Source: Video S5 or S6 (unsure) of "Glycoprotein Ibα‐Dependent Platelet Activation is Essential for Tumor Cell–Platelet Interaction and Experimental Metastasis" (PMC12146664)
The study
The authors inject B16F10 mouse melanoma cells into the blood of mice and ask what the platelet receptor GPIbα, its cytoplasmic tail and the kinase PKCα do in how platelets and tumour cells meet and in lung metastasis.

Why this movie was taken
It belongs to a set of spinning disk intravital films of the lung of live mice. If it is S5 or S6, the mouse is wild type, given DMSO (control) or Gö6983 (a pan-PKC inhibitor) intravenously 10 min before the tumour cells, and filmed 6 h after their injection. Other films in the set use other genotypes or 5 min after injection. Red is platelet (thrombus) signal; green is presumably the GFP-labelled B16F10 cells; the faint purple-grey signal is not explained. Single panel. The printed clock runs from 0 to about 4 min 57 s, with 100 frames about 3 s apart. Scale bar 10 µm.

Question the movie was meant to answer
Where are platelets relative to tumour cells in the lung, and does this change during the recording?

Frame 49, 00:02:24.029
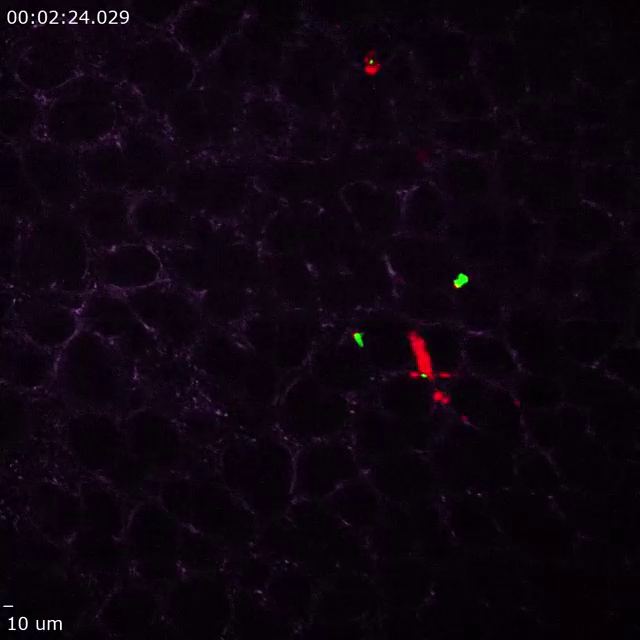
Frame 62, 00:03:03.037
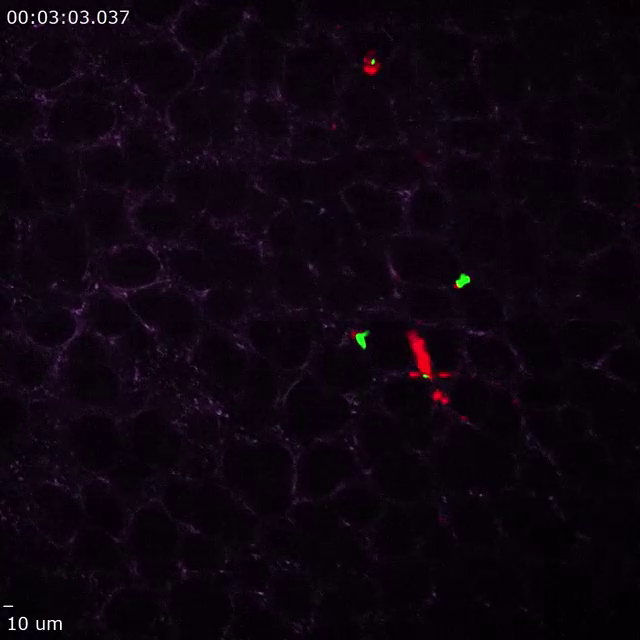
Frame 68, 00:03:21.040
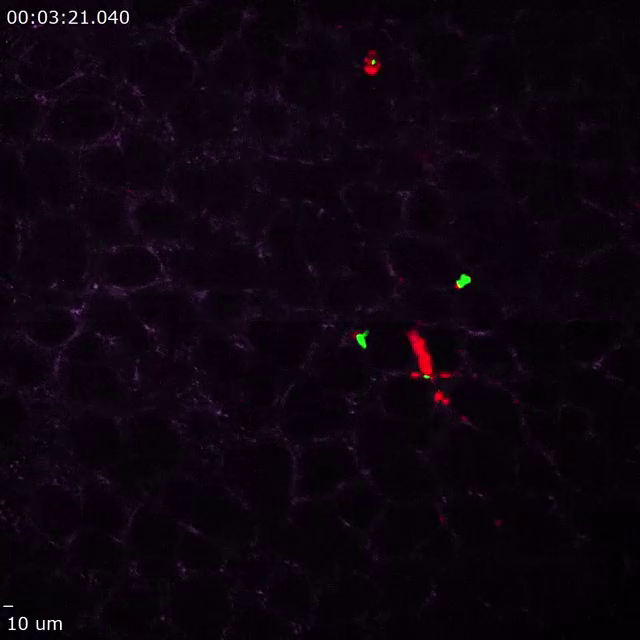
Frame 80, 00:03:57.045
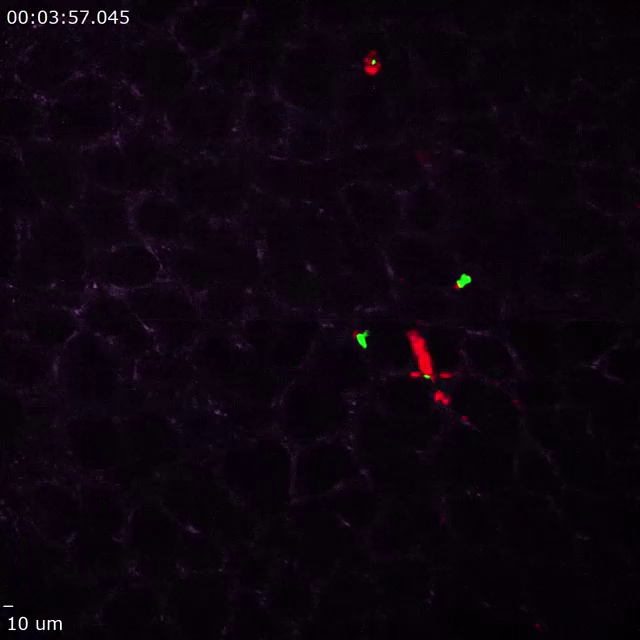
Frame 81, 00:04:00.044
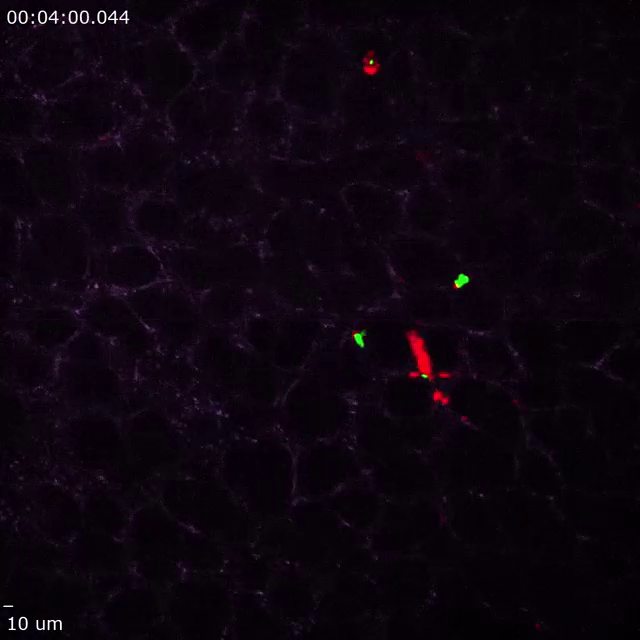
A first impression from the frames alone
An arrested melanoma cell turns from a waisted two-lobed shape into a shorter, chunkier one without reversing, while its platelet patch becomes more exposed. Seen in the frames: the cell is a peanut with a clear waist in the first minute. From about 2:24 the waist blurs, and it becomes a compact shape with three lobes in many later frames. Its long axis falls from about 17.5 to 15.5 µm, and the platelet patch at its end shows roughly twice the exposed area. The cell nearer the rod flickers reversibly and the rod is stable, so breathing alone fits poorly. Inference: a cell pinched at a capillary junction may be rounding, turning, pulling a lobe into one segment or pushing a lobe into a third branch. Contraction could be linked to platelets gathering at one pole. The waist could also mark two touching cells or fragments changing their overlap. Local slow focal drift remains possible.

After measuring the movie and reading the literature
Trapped melanoma cell slowly shortens beside growing platelet patch
Over five minutes, one of the two melanoma cells measured in a mouse lung film looks about 10% shorter and wider at one end, and its platelet patch looks larger, but a slow shift of the imaged plane could explain this as well as a real change in the cell.

The test that would settle this, a depth stack, does not exist, so the cause stays open. What is seen: 1 of 2 green melanoma cells measured in this lung film becomes shorter over five minutes, 16.55 to 14.95 px, while the other holds at 15.8 to 15.6 px. The fall holds at three thresholds and within matched breathing phases, and early and late shapes never swap back.

The first reader's account needs correcting. The change starts in the first minute, not at frame 49, and the end away from the platelets draws in first. The waist does not vanish: it stays near 8 px while the upper lobe widens and the lower narrows. The platelet patch is not merely uncovered. With background and green bleed-through removed, its red rises 49%, while the rod, the upper red spot and the other cell's red change by 3% or less.

Two explanations stand level at 45% each. For a slow shift of the imaged plane: the septal pattern around the cell changes steadily (correlation 0.99 to about 0.95), more than breathing changes it; cell area falls 7%; the small upper green spot shrinks as well; and in the DMSO film 5 of 5 bright objects change gradually. This partly meets the first reader's own refuting condition. For real deformation: the frame-to-frame background index follows the cell's area and width but not its length, and follows patch red slightly in the wrong direction. That test is limited, since the index may not capture slow depth drift and its slow part does track length. Widening is the weaker half of the finding. Platelet pull is untested and gains no support from the far end moving first.

None of five other movies shows the same pattern, but only one was still enough to judge; there the large in-focus cell keeps its length.

Figure 5E shows this field as the Gö6976 panel, so the film is most likely Video S7, not S5 or S6. The figures opened (2-6) and passages read contain per-field totals and no single-cell shape. The nearest paper opened, PMC8811052, describes tumour cells filling lung capillaries and staying put. What is left is a minute-scale outline change in one cell, in one plane, of modest interest.

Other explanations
1. Real slow deformation of a lodged cell (one end drawing in, mass moving into the upper lobe), 45%. For: end-specific, threshold- and breathing-independent, length uncoupled from the background index. Against: 1 of 2 cells, single plane, falling area, slow septal change. Active contraction and passive relaxation not separable.
2. Two touching cells or fragments sliding, about 7%. For: two lobes and a persistent neck. Against: no gap seen, though saturated green could hide one.
3. Bleaching, threshold or display, about 2%: same percentage fall at three thresholds; predicted edge loss about 0.2 px (inference).
4. Breathing alone, about 1%: phase-matched and covariate tests remove none of it.
Patch: real platelet gain or a plane shift revealing more of the cap. Pure uncovering by retreating green is disfavoured (+49% red, edge moves out). Platelet pull as the cause is untested, and the far end moving first gives it no support.

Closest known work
Nearest opened: PMC8811052, live mouse lung: tumour cells fill the capillary lumen, are held by physical restraint and are largely immobile. Same: lodged cells that stay in place. Differs: breast cancer cells, hours to days, no platelets or minute-scale shape in the passages read. Left as new: only a minute-scale outline change in one cell with a platelet cap, cause unknown.
PMC12146664 (source, opened): same film; platelet build-up in first minutes and per-field totals at 6 h, no single-cell shape.
PMC12307979 (opened, search words gave no match; abstract): platelet recruitment to tumour cells arrested in lung vessels.
PMC12402161 (not opened): melanoma cells deform in narrow channels in vitro.
PMC8318963 (not opened): short review of tumour cells and platelets in the microcirculation.
PMC4892380: recalled from memory, could not be opened; not used as evidence.

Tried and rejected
Breathing: does not remove the trend. Bleaching and threshold: too small. Patch as pure uncovering: red itself rises. Frozen or repeated frames: no zero difference among 99. Onset at frame 49: starts in first minute. Single septal segments as focus markers: uninformative. My earlier figure of -10% red around the small cell did not subtract changing background; with subtraction it is -2%. The lower red spots gave no usable value in that test (background estimate too high). Films s004, s005, s007, s008: too much movement, absence means nothing. Needed but impossible here: depth stack, endothelial and nuclear labels, more still cells.

